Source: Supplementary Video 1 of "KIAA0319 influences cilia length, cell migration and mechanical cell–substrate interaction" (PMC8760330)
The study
The authors knock out KIAA0319, a gene associated with dyslexia, in human RPE1 retinal pigment epithelial cells and compare cilia, migration and the mechanical forces that cells exert on their substrate.

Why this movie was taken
It shows the unmodified wild-type cells, the reference for the knockout. Cells were seeded sparsely on a soft elastic micro-cavity (effective stiffness about 6 kPa) in medium with serum, about 24 h before imaging. Left: phase contrast. Right: the displacement map of the same field from Elastic Resonator Interference Stress Microscopy (ERISM), which measures how far the substrate surface is moved vertically; no fluorescent label is used. The colour bar runs from -500 (black, through purple) to 500 (white, through yellow), with orange near zero; its unit is not printed (probably nm), and negative values are taken to mean pushed down and positive pulled up. One frame every 5 min for about 17 h, x20 objective; clock in hh:mm. Scale bar 100 µm.

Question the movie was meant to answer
How do individual wild-type cells move, and where and how do they deform the substrate over time?

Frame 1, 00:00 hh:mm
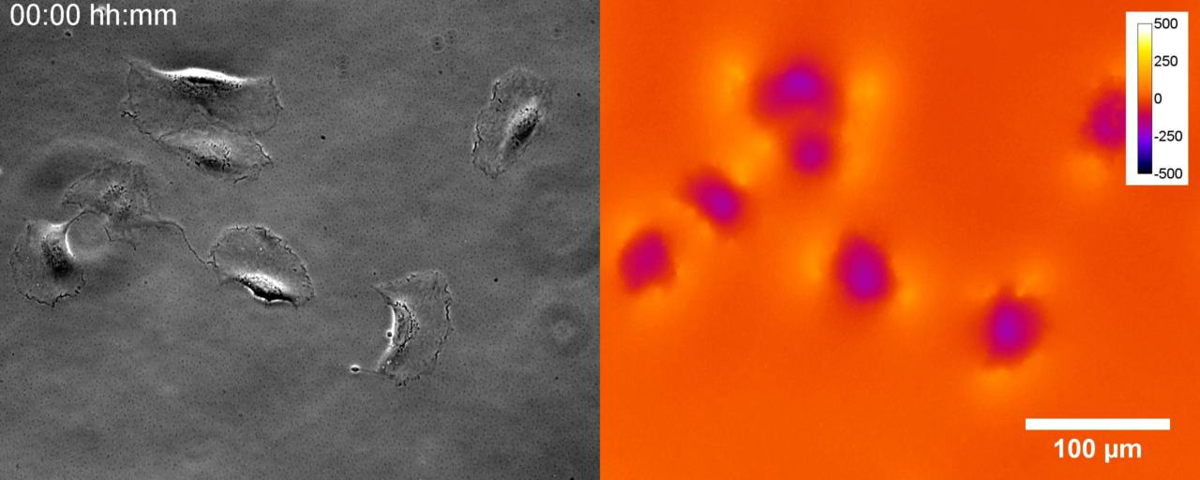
Seven RPE1 cells, flattened epithelial cells from the retinal pigment layer, are crawling on an elastic surface soft enough to yield to their forces. In cells like these, actin polymerisation pushes a thin lamella forward, integrin adhesions grip the substrate, and myosin II contracts actin bundles strung between adhesions, which also helps free the rear. ERISM reads only the vertical component. In podocytes the same pattern, a dent under the body with lift near the periphery, is attributed to inward contraction passed through focal adhesions, which compresses the elastomer under the body (PMC12159891); bundles sloping up over the nucleus could add to the push. The movie will set the wild-type pattern against which loss of KIAA0319 is judged.

The cells are already spread, and several are polarised and under tension. The lower-right cell carries a broad, ruffled lamella on one side and its body against a concave, phase-bright rear, with a thin remnant trailing behind, so it is probably heading toward the lamella. Every cell body sits over a dent of roughly 130–200 units, flanked by weaker upward displacement. In this cell and the central one, the lift lies mainly at the lateral ends rather than under the leading edge, suggesting contraction across the direction of polarity. The upper two cells touch yet keep separate dents, and a fine process joins the central cell to a left-hand neighbour.

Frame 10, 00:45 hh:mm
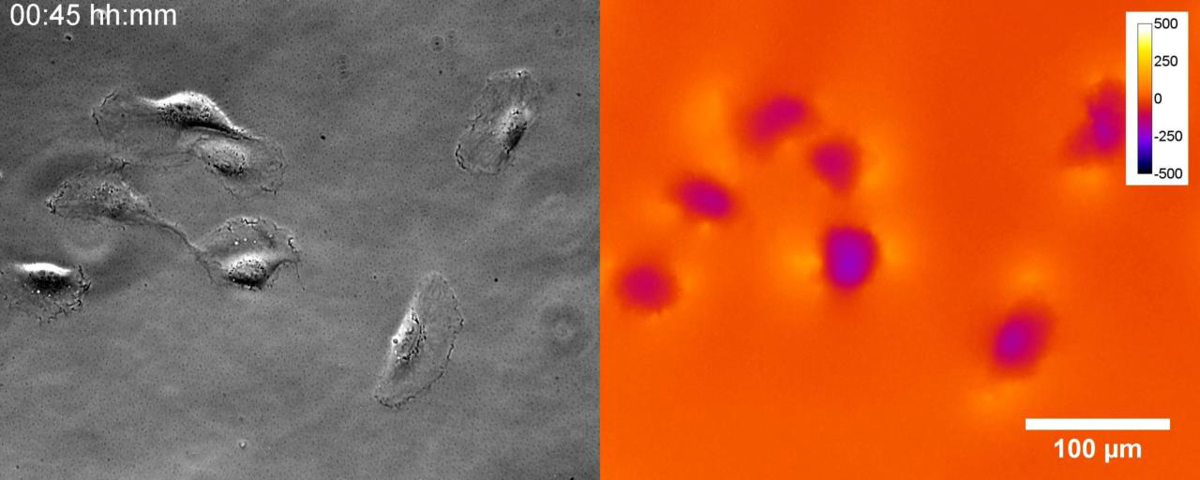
The cells are advancing by separate steps of protrusion and rear release, and the substrate map follows their changes of anchorage. The lower-right cell loses its trailing remnant by about 00:20 and draws out into a crescent. Its dent elongates with it and the lift stays at the two tips, supporting contraction across the direction of polarity.

The uppermost cell's dent weakens over tens of minutes while its taut rear still holds. Between 00:40 and 00:45 its right flank abruptly pulls in, leaving a taper toward its neighbour and a lamella on the left, as the lift on the released side fades. Probably tension ebbed as adhesions weakened, before the last ones gave way; contact with the cell below may have contributed.

The process reaching the central cell thickens into its neighbour's tail as that neighbour moves away. The central cell's rear gathers inward, yet its dent remains among the deepest, so shortening the rear did not relax it.

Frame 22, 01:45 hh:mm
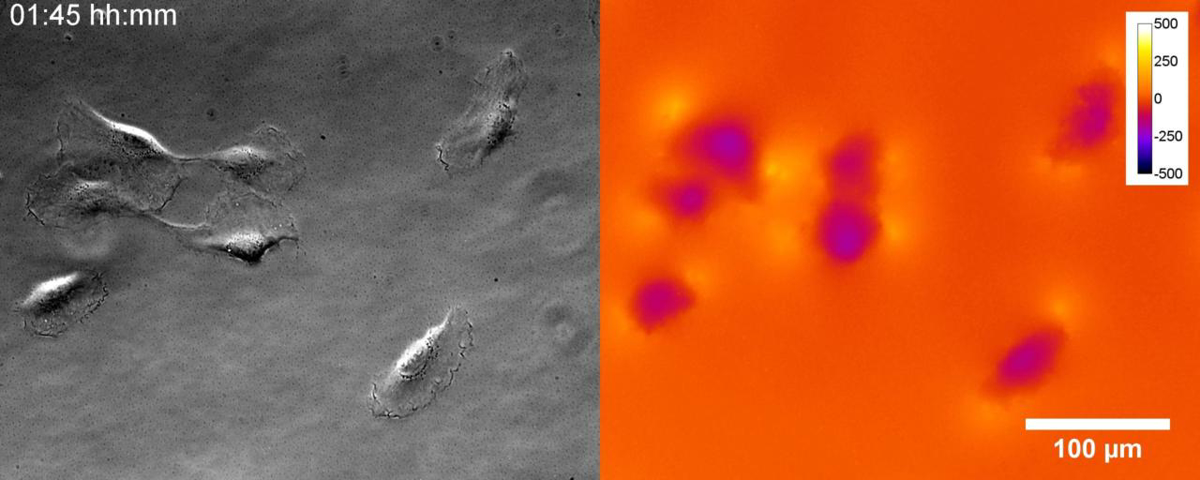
The uppermost cell rebuilds tension quickly after its rear release. By 00:55 its body has gathered into a compact mass and its dent has deepened, so the detachment did not exhaust its contractility; some of the extra push may come from the rounded, thicker body. It then respreads, its lamella shifting from the left toward the gap below. A taut, concave edge forms on the opposite side, and lift strengthens at both ends of that edge, probably where new adhesions anchor a contractile bundle. A thin strand still links it to the cell on its right.

The central cell advances roughly 15 µm, and its dent travels with the body. Its rear bows inward between two side anchors, where lift persists, while its lamella reaches the cell above. Their dents now abut but keep separate minima, as do those of the two left-hand cells that overlap, so each cell still seems to bear its own load.

The lower-right cell narrows and its dent lengthens between lifted tips, while the lower-left cell pivots.

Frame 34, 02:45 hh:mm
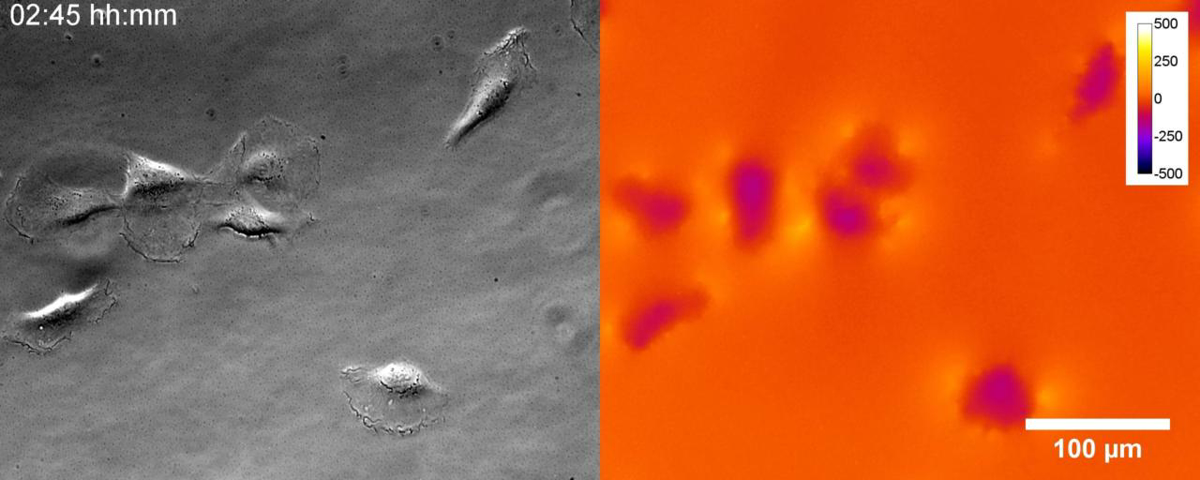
The former uppermost cell turns its polarity axis and then releases its old anchor. Its lamella advances past the thin tail of the left-hand cell from about 02:25 and opens into a rounded fan beyond it, so a neighbour's process did not block protrusion. Its dent first weakens. Between 02:35 and 02:40 the left end of its taut edge snaps in and most of the lift there disappears. The dent stretches along the body-to-lamella axis without losing depth, and its volume, a usual ERISM proxy for contractile force, grows by about a tenth by 02:45. As in its earlier release, detachment is followed by redistributed load rather than lasting relaxation; probably the remaining adhesions take up the tension. The left-hand cell's tail also shortens in that step.

The lower-right cell gives up its upper tip, swings its lamella round and spreads crosswise; its dent rounds up while lift re-forms at its new lateral ends, so the force pattern turns with polarity. The upper-right cell narrows and advances, trailing a tapered rear. The central cell's dent becomes smaller and shallower, yet stays distinct from its neighbour's.

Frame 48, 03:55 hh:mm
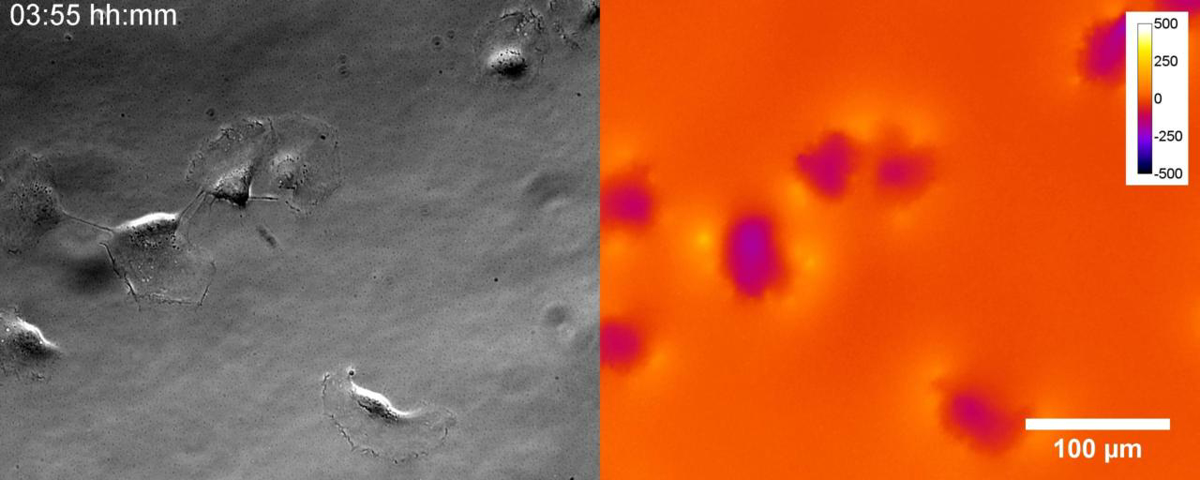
The cells again advance by extending first and moving load afterwards, and the central cell keeps its heading while pivoting toward its left. From 02:55 to 03:30 it widens a narrow process beside the cell above into a lamella, while one end of its rear stays anchored and bows into a concave bay. Its dent stretches toward the new lamella by about 03:20, then gathers about 35–40 µm from its start as the anchored end is drawn in, leaving thin retraction fibres. Adhesions under the new lamella probably matured enough to take tension before the old ones let go.

The former uppermost cell hauls its body about 40 µm into its fan. Its dent travels along and deepens sharply after the release, to about 270 units at 03:00, before easing to just under 200 with lift on both flanks. It remains tied to both neighbours by thinning strands, so these links did not stop it.

The upper-right cell withdraws its tail between 02:55 and 03:10, and its dent becomes compact and deeper, again load redistributed rather than lost. By contrast, the lower-right cell's dent becomes shallower as it bends back into a crescent, so a strongly polarised shape need not mean a stronger push.

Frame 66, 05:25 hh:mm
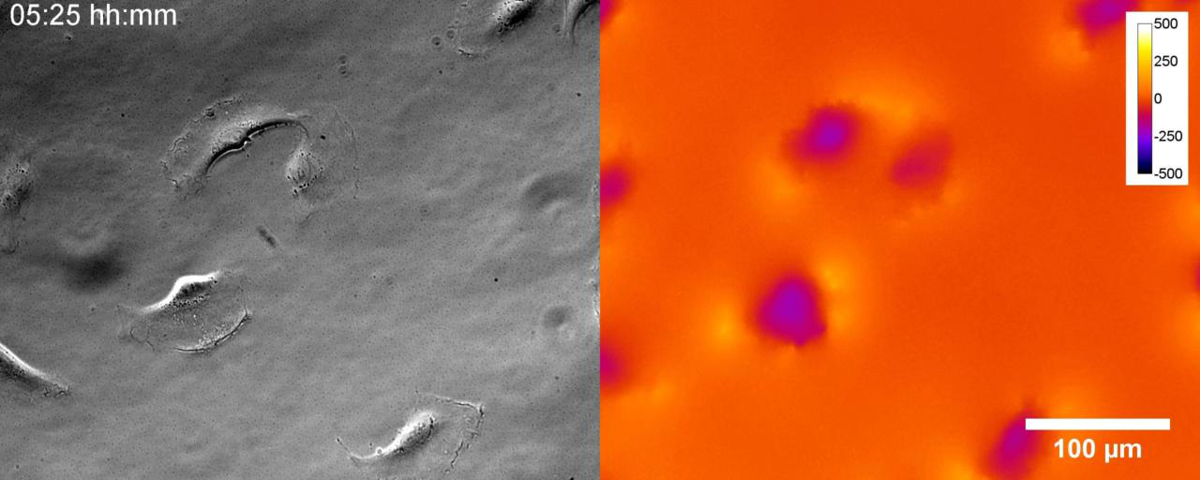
The former uppermost cell breaks free of its neighbours and settles into steady crescent-shaped crawling. Its strands to the central and left-hand cells thin to a trace and part between about 04:10 and 04:25, yet its dent stays among the deepest, so those links were not needed to sustain its load. The dent travels nearly 50 µm with the body and becomes compact, while lift stays at the two flanks, as expected if side adhesions are continually renewed around a transverse contractile bundle.

The central cell's rear straightens from a pointed corner into a long arc curving round its right-hand neighbour. Its dent first stretches along the arc (04:40–04:55), then gathers and deepens by 05:25, suggesting tension built after the new shape was set. The neighbour's dent remains shallow and separate.

The lower-right cell deepens its dent as a symmetrical crescent, then loses its left-hand anchor between 04:40 and 04:55. Its lamella swings to the opposite side and the dent elongates along the body, again reorientation with release rather than lasting relaxation.

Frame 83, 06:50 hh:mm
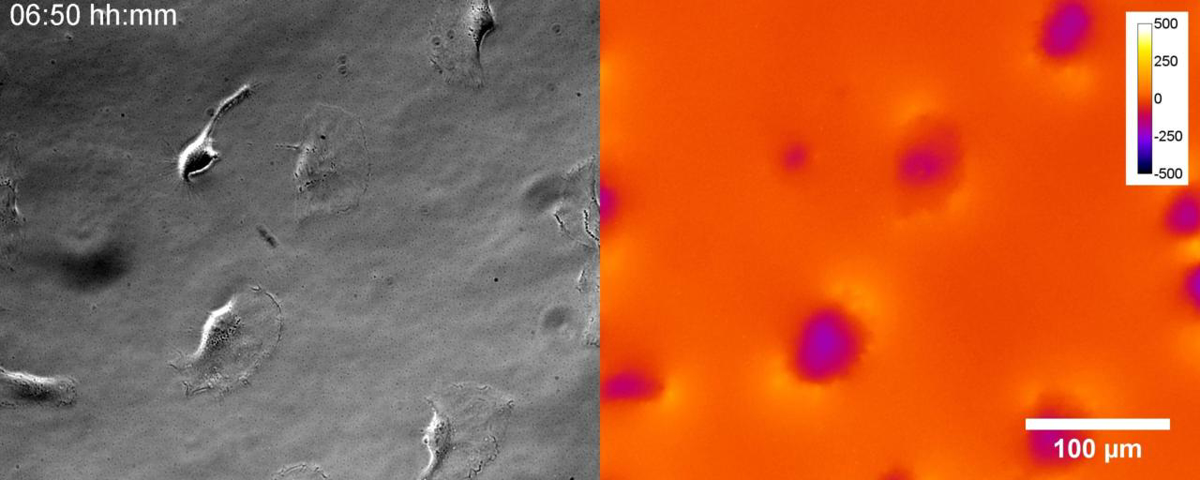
The central cell loses nearly all its mechanical load, unlike the releases described so far. By 05:55 its arc has drawn off the right-hand neighbour into a straight taut edge, with a deeper dent and strong lift at both ends. Between 06:35 and 06:50 its lamella collapses into a bright, thick body with one thin tail, the lift vanishes and the dent shrinks to a faint spot. Too few anchored adhesions probably remain for contraction to work against. This could be wholesale detachment or the start of mitotic rounding; no division is visible yet. A thick body alone clearly pushes little. The neighbour keeps its shallow dent, so its load is its own.

The lower-left cell, half out of view, offers a likely precedent. Its visible dent fades from 05:25, it is a sphere on a thin tail by 05:50–05:55, and at 06:00 two bright round bodies touch at the border. They flatten within ten minutes and the dent is back by 06:20, so this was very probably a division, with unloading first and rapid reloading afterwards.

The former uppermost cell, its dent shallower by 06:10, releases its stretched left anchor between 06:20 and 06:35. The dent deepens and lift re-forms along its turned axis, again redistribution.

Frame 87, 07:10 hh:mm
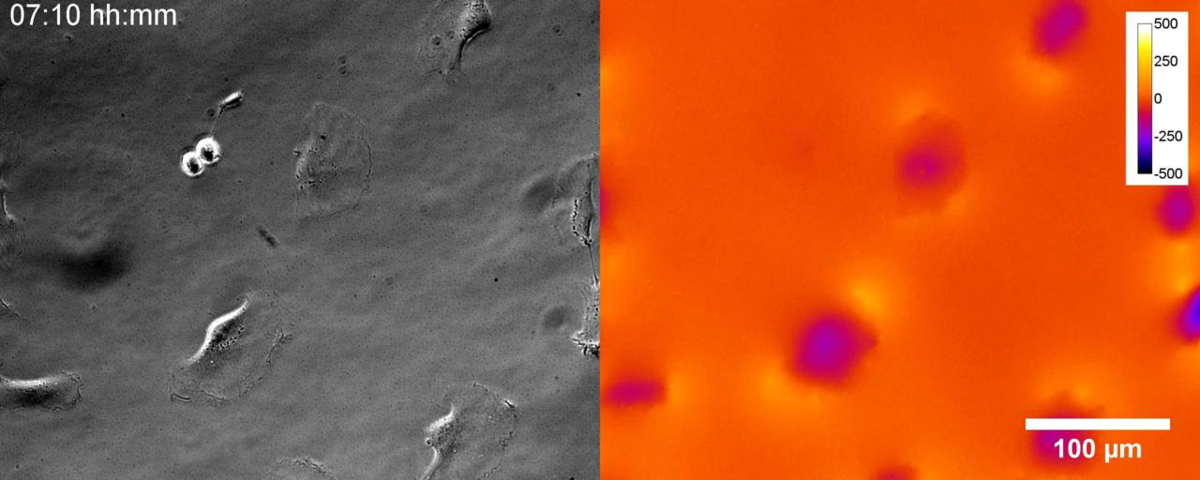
The central cell is dividing, which settles the question left open at 06:50: its collapse was mitotic rounding, not a failed attachment. It becomes a phase-bright sphere by 07:00 and, between 07:05 and 07:10, cleaves into two touching round daughters. Its dent keeps fading until barely detectable. In other cells, mitotic entry dismantles focal adhesions and stress fibres and moves actomyosin into a stiff cortex; tension probably now closes on the cell itself, so even furrowing hardly moves the substrate. A thin thread to a bright remnant of the old tail persists, and the daughters separate roughly along its direction, so retained attachments may have helped orient the spindle.

The right-hand neighbour keeps its shallow dent, unaffected by the division. The interphase cell below remains heavily loaded: its taut rear lengthens while its opposite lamella ruffles, and lift strengthens at the upper end of that rear, supporting contraction between side anchors.

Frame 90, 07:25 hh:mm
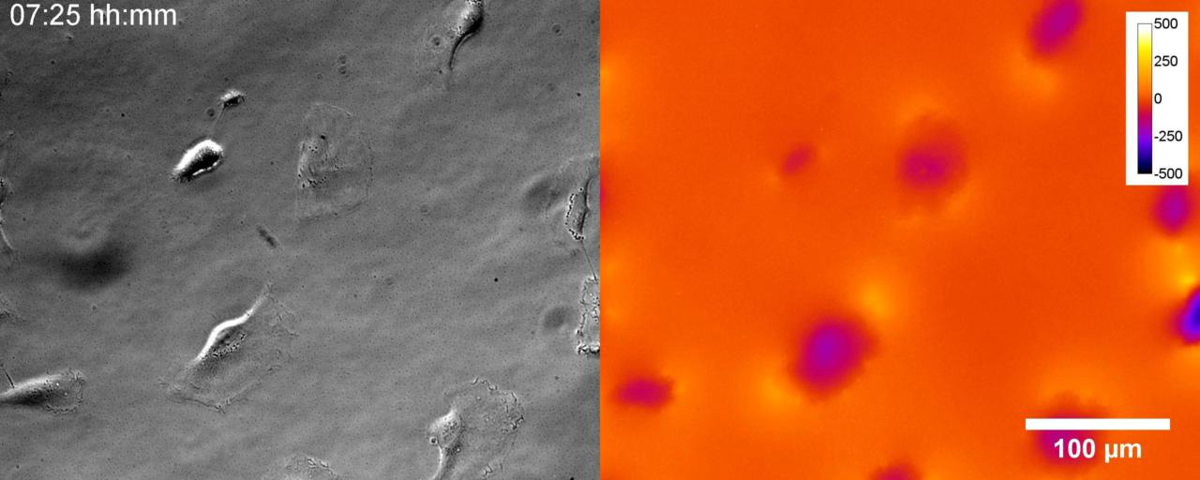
The daughters are leaving mitosis and have begun to push on the substrate again, about 15–20 min after cleavage. They remain round at 07:15, lose their spherical outline by 07:20, and by 07:25 have flattened into an elongated, still thick pair. Their dent is barely detectable until 07:20, then appears by 07:25 as a small, shallow trough along the pair's long axis, without measurable lift around it yet. Spreading thus precedes loading. In other cells, the fall in Cdk1 activity lets integrin adhesions regrow and actomyosin return from the cortex to basal bundles; that probably gives contraction something to pull against here. The daughters share one unresolved dent, so each one's contribution is unclear. The thread to the old tail persists.

The heavily loaded cell below keeps stretching its taut rear, mostly at the upper end. Its dent stays elongated along that rear while lift persists at both ends, again supporting contraction between side anchors. Its lamella ruffles without clear net advance.

A cell entering at the right border, drawn into a ruffled, compact shape, now makes the deepest dent in the field, beyond 340 units, so polarised crawling is not what gives the strongest push.

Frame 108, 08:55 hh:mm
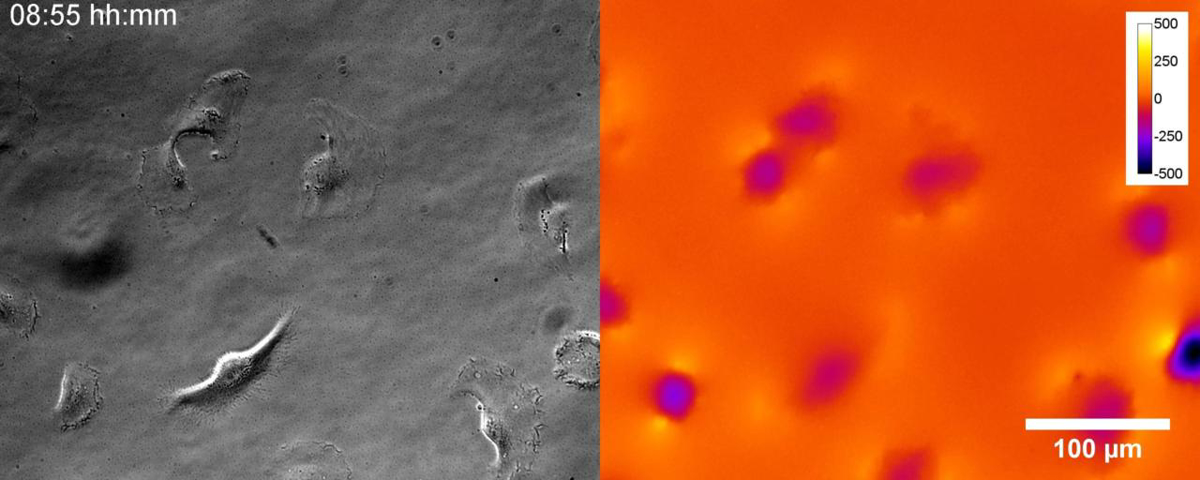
The daughters regain strong loading within about 45 min of cleavage, then divide it between them. They spread lamellae by 07:40–07:55 as their shared trough deepens to roughly 250–300 units, with lift at its sides. From about 08:00 it becomes shallower and splits, although the pair's total dent volume falls only by about a fifth; by 08:55 the daughters have separate dents about 43 µm apart. Each has probably built its own adhesions and contractile bundles, although a curved, taut margin still joins them. The upper daughter spreads over the old tail site, so retained attachment may have guided it.

The heavily loaded cell below keeps most of its dent until about 08:40, then loses lamella and load together. By 08:55 it is a bright spindle fringed with retraction fibres, its dent volume about halved and lift weak. This resembles the central cell before mitosis, but could be simple retraction.

The cell at the upper border loses its dent by 07:55 and is a sphere by 08:05, probably entering mitosis, before it leaves view. The lower-left cell pulls in its tail by 07:40 and its dent deepens, again release followed by loading.

The right-border cell contracts to a round, ruffled disc. Its dent reaches about 480 units, near the end of the scale, with exceptionally strong lift beside it: a compact, unpolarised cell here pushes about twice as hard as most.

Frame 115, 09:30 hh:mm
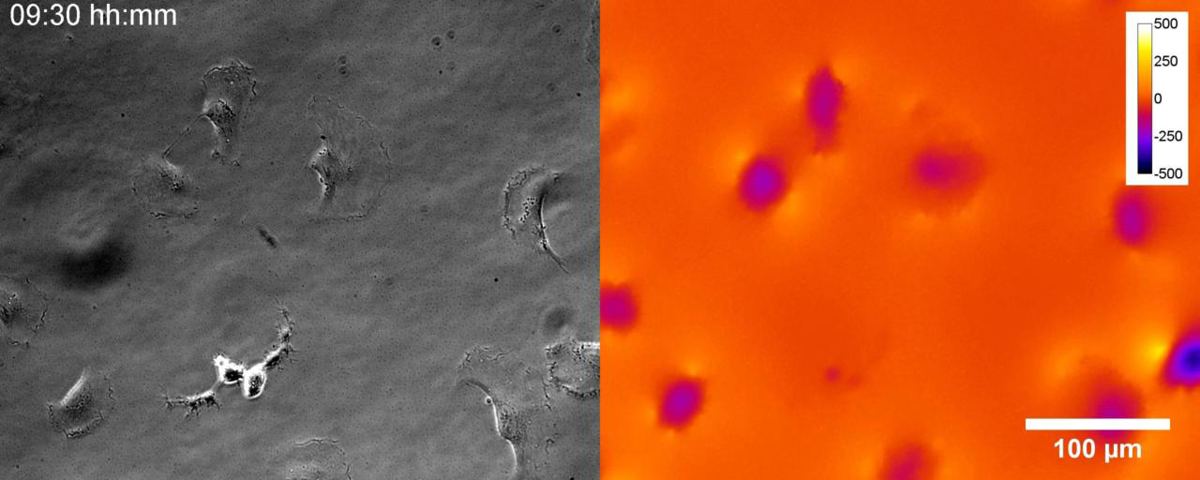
The heavily loaded cell was entering mitosis, which resolves the doubt left at 08:55. Its dent collapses mostly between 08:55 and 09:05, before the body becomes a sphere at 09:10–09:20, so unloading precedes full rounding, probably as adhesions and stress fibres come apart. It cleaves by 09:25 into two daughters. At 09:30 the left one is irregular and bleb-like and the right one a smooth oval, and only faint dents reappear. Two branched tails still hold the substrate but produce no visible lift, so attachment alone carries little load. The daughters lie obliquely across the line of the tails, weakening my suggestion that retained attachments set the division axis, unless the pair rotated.

The earlier daughters replace their curved margin with a thin straight thread by 09:05. It is still unbroken at 09:30, over two hours after cleavage, and carries a small bead, which favours a cytokinetic bridge with its midbody over a retraction fibre. Both dents persist, the upper one lengthening along its turned body, so each daughter carries its own load while still joined.

The ruffled right-border cell begins to spread and its dent eases from about 480 to 380 units.

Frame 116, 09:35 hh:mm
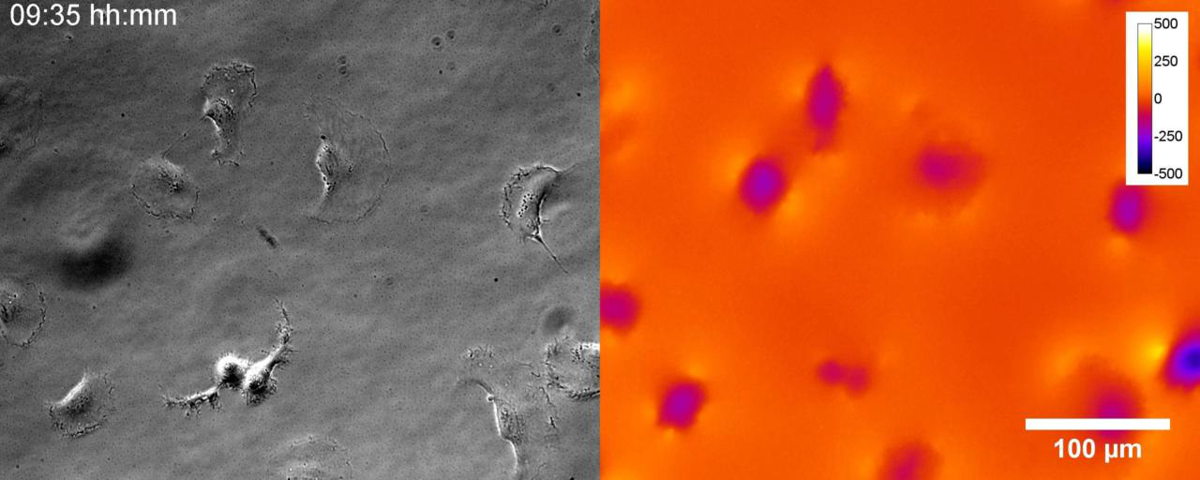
The new daughters begin respreading abruptly, about 10 min after cleavage, and their load starts to return in the same 5 min step. Both bodies are now fringed with fine ruffles and spikes and have lost much of their sharp, bright rim. Each daughter is continuous with one of the two old tails, and the right-hand one broadens into its tail. Retained attachments therefore probably guide respreading, as retraction fibres do in other epithelial cells (PMC7614879), even if they did not set the division axis.

The faint spots become a two-lobed dent, with minima about 17 µm apart beneath the two bodies. Unlike the central cell's daughters, these push separately from the start, though still shallowly and without clear lift. Probably new adhesions under the bodies are engaging reassembling actomyosin.

The right-hand crescent cell draws its taut rear toward its body, and its dent shifts several micrometres with it. Elsewhere loading is essentially unchanged.

